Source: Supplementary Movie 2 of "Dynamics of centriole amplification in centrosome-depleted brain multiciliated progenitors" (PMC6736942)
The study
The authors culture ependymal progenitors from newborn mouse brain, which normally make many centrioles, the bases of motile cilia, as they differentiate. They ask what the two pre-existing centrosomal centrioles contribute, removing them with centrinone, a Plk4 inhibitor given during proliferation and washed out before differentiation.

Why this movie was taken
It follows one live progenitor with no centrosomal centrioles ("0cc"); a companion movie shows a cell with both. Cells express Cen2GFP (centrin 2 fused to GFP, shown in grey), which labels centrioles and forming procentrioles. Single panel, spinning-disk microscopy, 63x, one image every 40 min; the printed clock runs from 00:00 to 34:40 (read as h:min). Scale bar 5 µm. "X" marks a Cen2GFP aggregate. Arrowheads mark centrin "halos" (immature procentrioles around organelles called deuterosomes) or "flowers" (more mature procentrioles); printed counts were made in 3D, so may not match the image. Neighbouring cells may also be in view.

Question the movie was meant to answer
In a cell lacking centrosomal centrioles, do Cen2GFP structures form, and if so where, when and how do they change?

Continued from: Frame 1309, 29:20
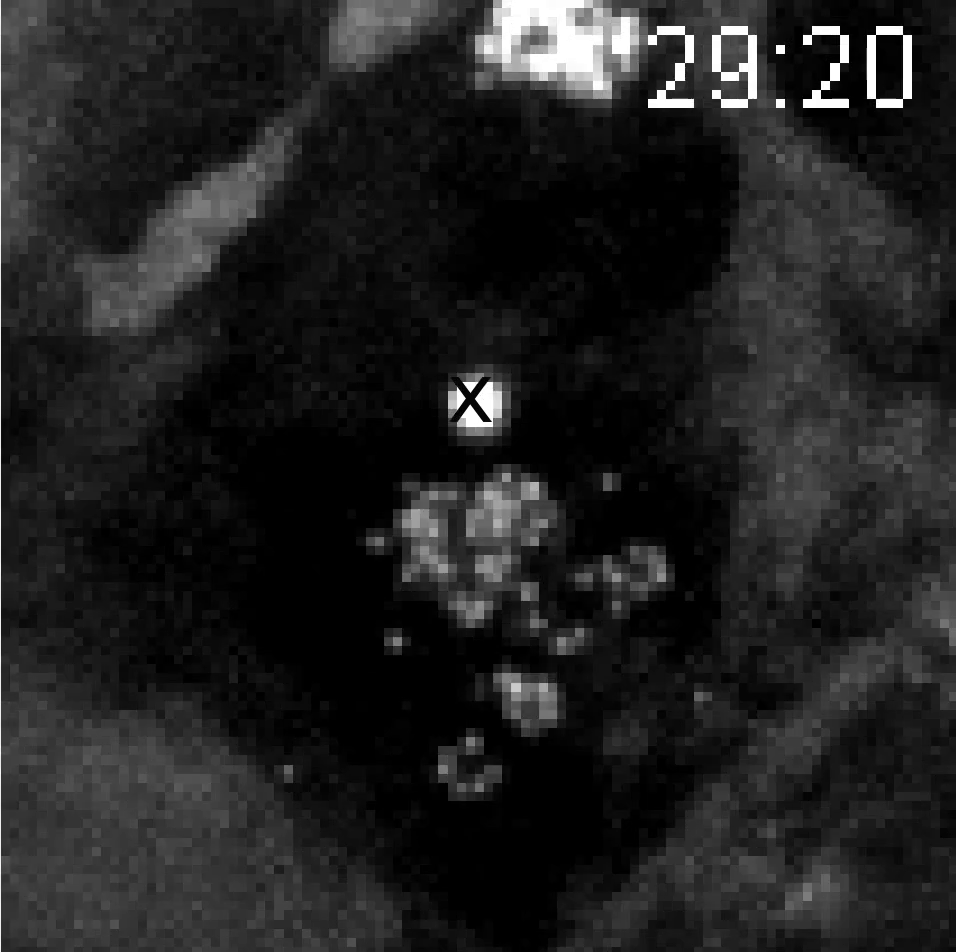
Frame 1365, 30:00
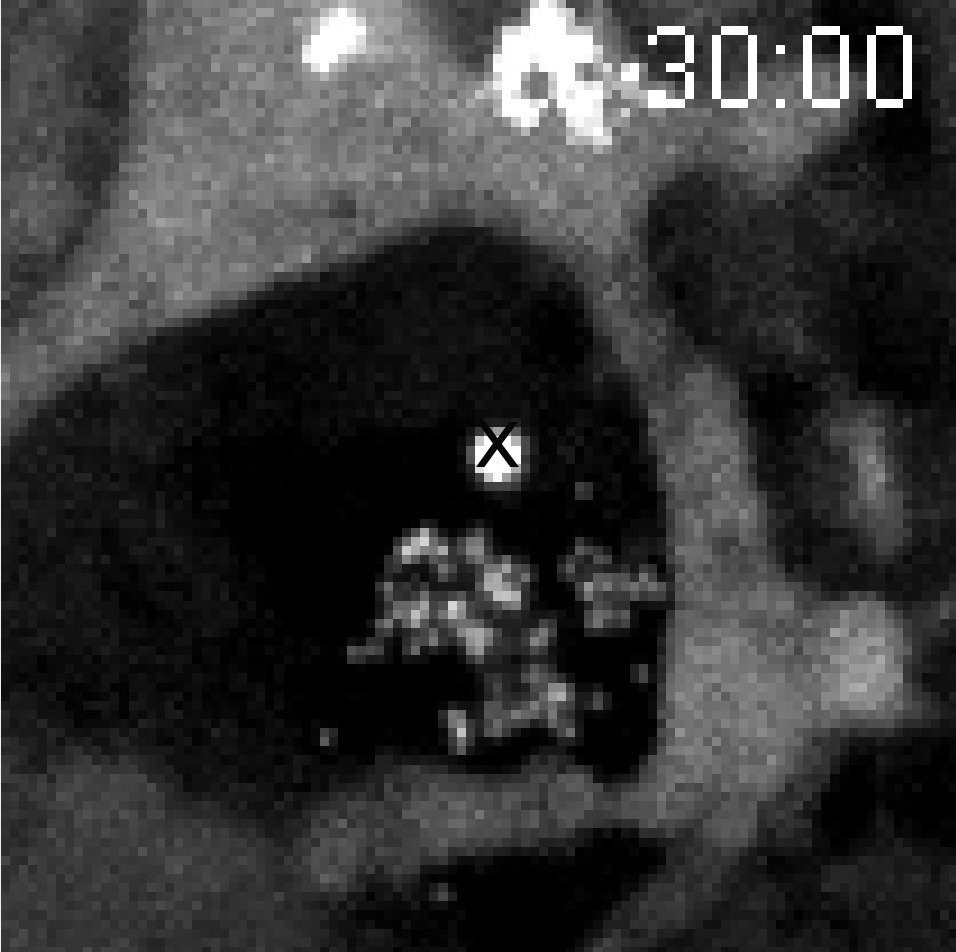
The progenitor is continuing to release its centrioles, and the step is moving quickly: within 40 minutes the last clearly open, beaded ring has gone, and most flowers have become irregular chains and loops of separate points. Single foci still lie around the edge of the group. This fits centrioles losing their hold on deuterosomes across the whole set, though a ring tilted on edge would also look like a short bar, as one does now at the end away from the aggregate. The pool's haze remains undetectable.

A brighter neighbour now wraps around much of the cell and outlines it as a dark, rounded profile. The aggregate and nearest centrioles shift one way while the farthest groups shift the other, so the set becomes about a fifth more compact, its signal lying on average 2.2 µm from its centre instead of 2.7 µm. Squeezing by the neighbour probably contributes, and this regrouping should not be read as active gathering or apical docking. The freed centrioles have not yet scattered, but with the neighbour hemming them in, that does not show that detachment and dispersal are separate steps.

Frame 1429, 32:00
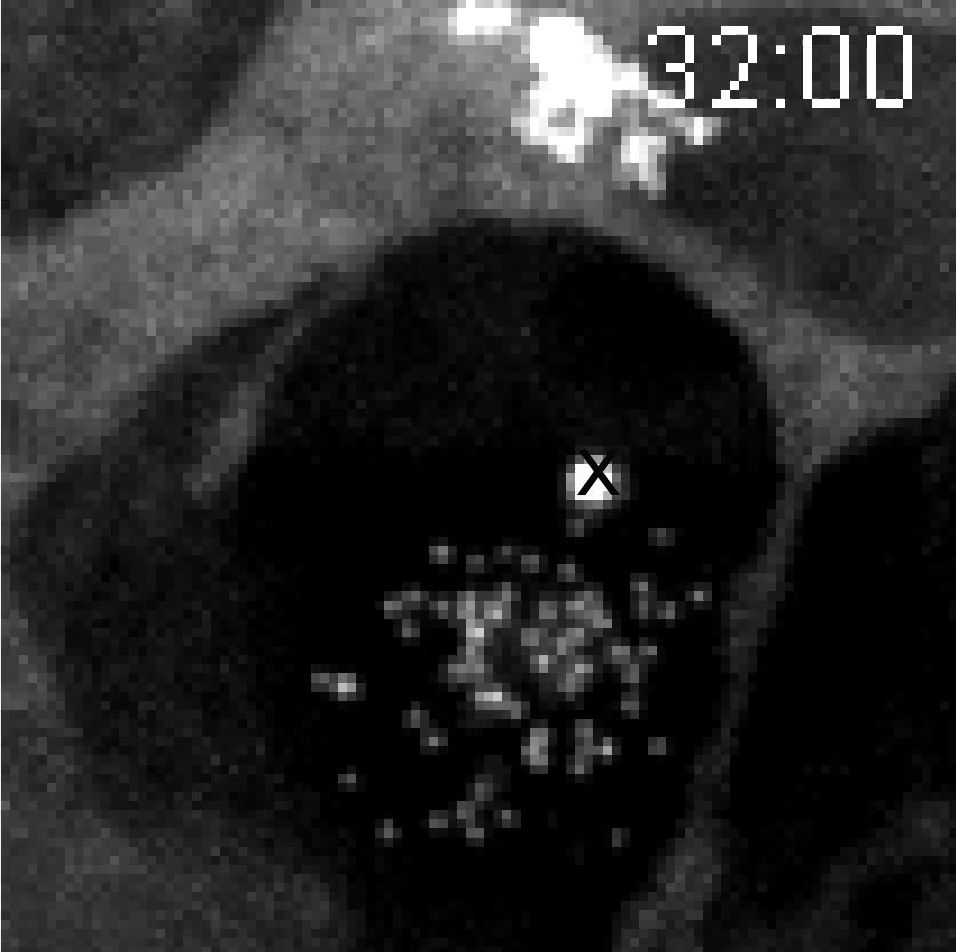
The progenitor has now nearly finished freeing its centrioles and has opened them into a loose field, giving it several dozen separate centrioles without a centrosomal pair. At 30:40 the set is still compact, with one bright clump and short chains of grains. By 31:20 single foci lie well out on most sides, and by 32:00 the clump has also come apart, with close to 50 points resolved. The points are now small and similar in size, as expected for individual centrioles, with two grainy groups left in the middle where some may still be attached or overlap in projection.

The opening came mostly between 30:40 and 31:20, and the field is no wider at 32:00. Part of it is recovery from the neighbour's squeeze, because the set was already almost this wide at 29:20; the true outward gain is modest, and the larger change is that groups have become single points. In similar cells, microtubules and dynein pull centrioles along the nuclear surface and help them detach (PMC13142301), so release and spreading may be one process; neither is labelled here, and apical docking cannot be judged in this view. The aggregate stays intact, unlike the flowers.

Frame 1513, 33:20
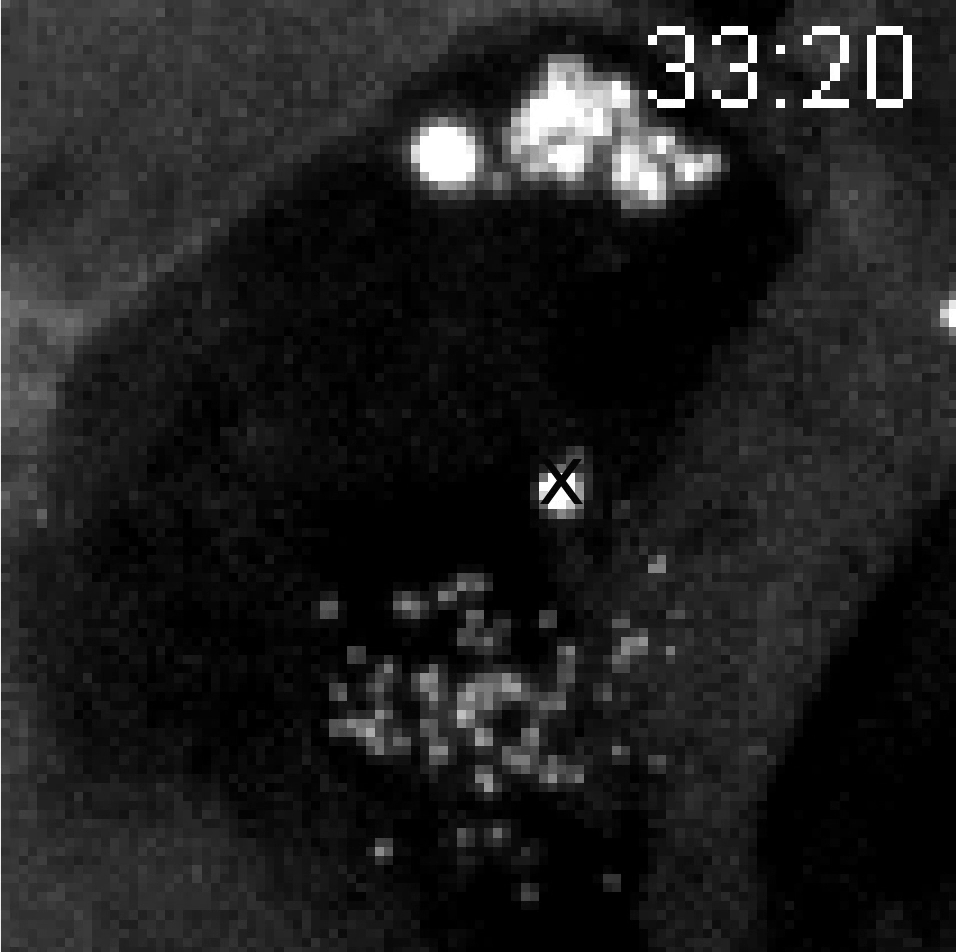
The progenitor is not spreading its centrioles any farther outward over this interval and is mainly loosening the groups left in the middle, so release is close to complete. At 32:40 the central centrioles form a broad, branching band with single foci around it. By 33:20 that band has opened into short chains and separate points, while the field as a whole is no wider than at 32:00. The last detachments therefore go on without further expansion. A loop of points around a dark gap remains near the centre. It could be a flower not yet fully released, or free centrioles lying in a ring by chance.

The set lies closer to the aggregate at 32:40 and farther again by 33:20, ending about where it was at 32:00, so there is no steady drift between them; the aggregate again stays intact. The bright neighbour thins around the cell by 33:20 without the field expanding, so its pressure was probably not what limited the spread at this stage. The large saturated masses stay behind, so they probably do not belong to that neighbour. Apical docking still cannot be judged.

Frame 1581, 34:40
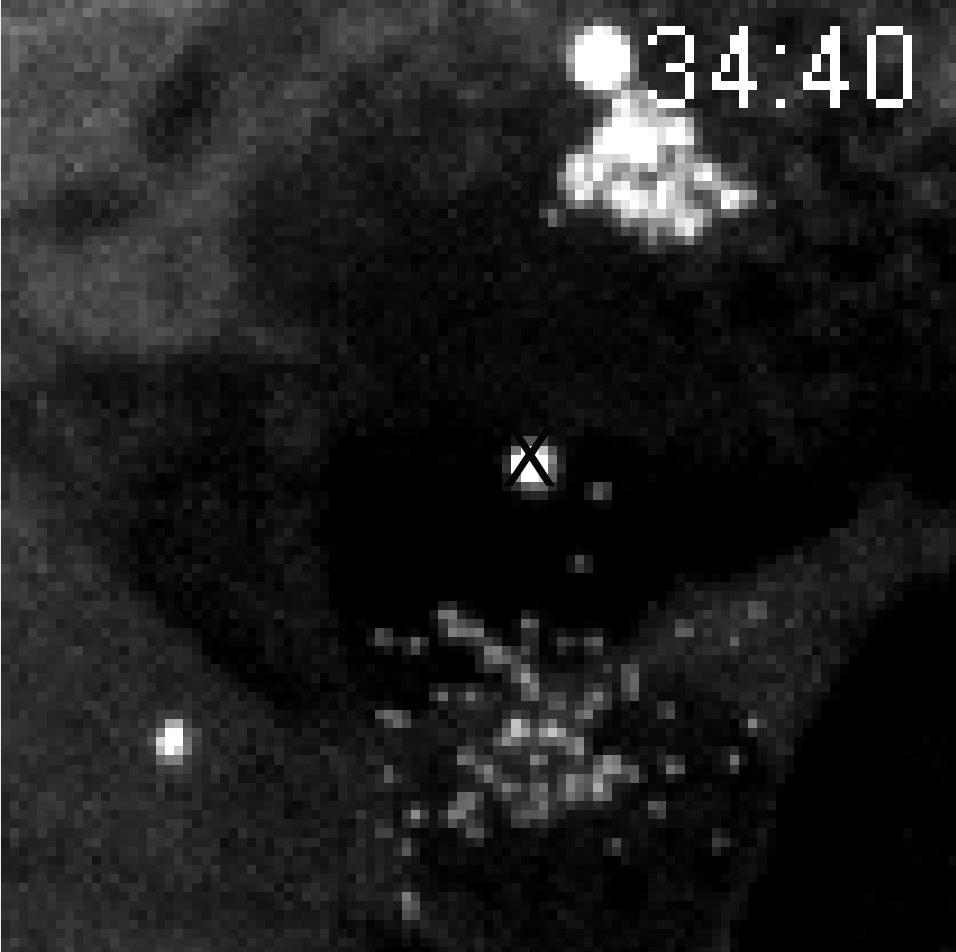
The progenitor ends the movie with its new centrioles mostly freed and spreading slightly again after the pause from 32:00 to 33:20. At 34:00 a bright clump sits in the middle and a neighbour's cytoplasm overlaps the set, but the field as a whole is no narrower. By 34:40 it is about a tenth wider than at 33:20. Its centre lies farther from the aggregate, while two foci now lie close to the aggregate. The central loop is no longer recognisable, consistent with a late-releasing flower or a chance arrangement. A straight row of points could be centrioles carried along a microtubule, but chance alignment is possible. The bright new spot away from the field lies in brighter cytoplasm, so it is probably a neighbour's.

Overall, this cell passes from halos to flowers to dozens of separate centrioles, in order and within one region of the cell. If its centrosomal pair was truly absent, which Cen2GFP alone cannot prove, that pair is not essential for starting, localising or coordinating amplification. Docking and ciliation are not shown.

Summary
Multiciliated cells build dozens of centrioles by growing procentrioles in groups around deuterosomes, maturing them, then freeing them as future basal bodies. This progenitor, which should lack centrosomal centrioles, goes through those stages in order. At 00:00 it is already in A-phase, with one halo beside a diffuse, grainy Cen2GFP pool. The pool stays in one region, often changing shape, while marked halos rise to three (06:00), five (12:40), six (20:00) and nine (22:00), mostly around its margin. Amplification thus lasts more than 26 hours. The pool dims mainly after 18:00, with a partial recovery at 23:20.

Around 26:00 the groups become brighter and beaded, and nine flowers are marked at G-phase entry (26:40). At D-phase entry (28:40) flowers loosen into separate points. The pool is no longer distinguishable by 29:20. A neighbour squeezes the set at 30:00; it reopens by 31:20, and by 32:00 close to 50 separate points are resolved, in a field only modestly wider than before the squeeze. The aggregate remains intact. Docking and ciliation are not shown.

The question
Yes: Cen2GFP structures form and complete the sequence from halos to flowers to separate centrioles. They arise in one region, around a persistent pool. The marked frames at 00:00, 06:00, 12:40, 20:00 and 22:00 show halos accumulating, 26:40 to 27:20 show flowers, and 28:40 to 34:40 show release and spreading.

In the companion cell with both centrosomal centrioles, the same sequence unfolds around a similar pool, but two bright foci stay visible inside that pool. No such lasting pair is seen here once the pool thins, which supports the pair's absence without proving it. The companion goes from one halo to flowers in 13:20, with 14 groups, and from flowers to release in 80 minutes; this cell takes 26:40, with nine groups, then two hours.

The movie answers when and how clearly, but where only partly: no halo is seen leaving the pool, the cell's nucleus is not identified (the bright body beside the pool is probably another cell), and 40-minute intervals with depth changes prevent tracking each group. It is one cell, and its starting point is missed.

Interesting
The pool lasts through amplification and vanishes near release, without a visible centrosome to anchor it. In related cells such a pool contains pericentrin and Deup1, and depends on microtubules and dynein (PMC13142301), so it could be a self-organised nest that concentrates centriole components. Confidence is good for its persistence and low for its role, since its dimming partly reversed. Imaging Deup1 and pericentrin together, photobleaching the pool, and depolymerising microtubules in cells without centrosomal centrioles would test this.

Halos appear over many hours, yet the groups mature and loosen nearly together. A cell-wide switch could override differences in age. I am fairly confident of the synchrony, though not of its cause. A live Cdk1 activity reporter, with timed Cdk1 or Plk1 inhibition, would test it.

Amplification took twice as long here as in the companion cell and made fewer groups, while the later phases remained short. Losing the centrosome could slow the supply of components, or leftover centrinone could slow Plk4. Confidence is low, with one cell of each kind. Timing many cells of both kinds, including centrinone-treated cells that kept their centrioles, would separate these.

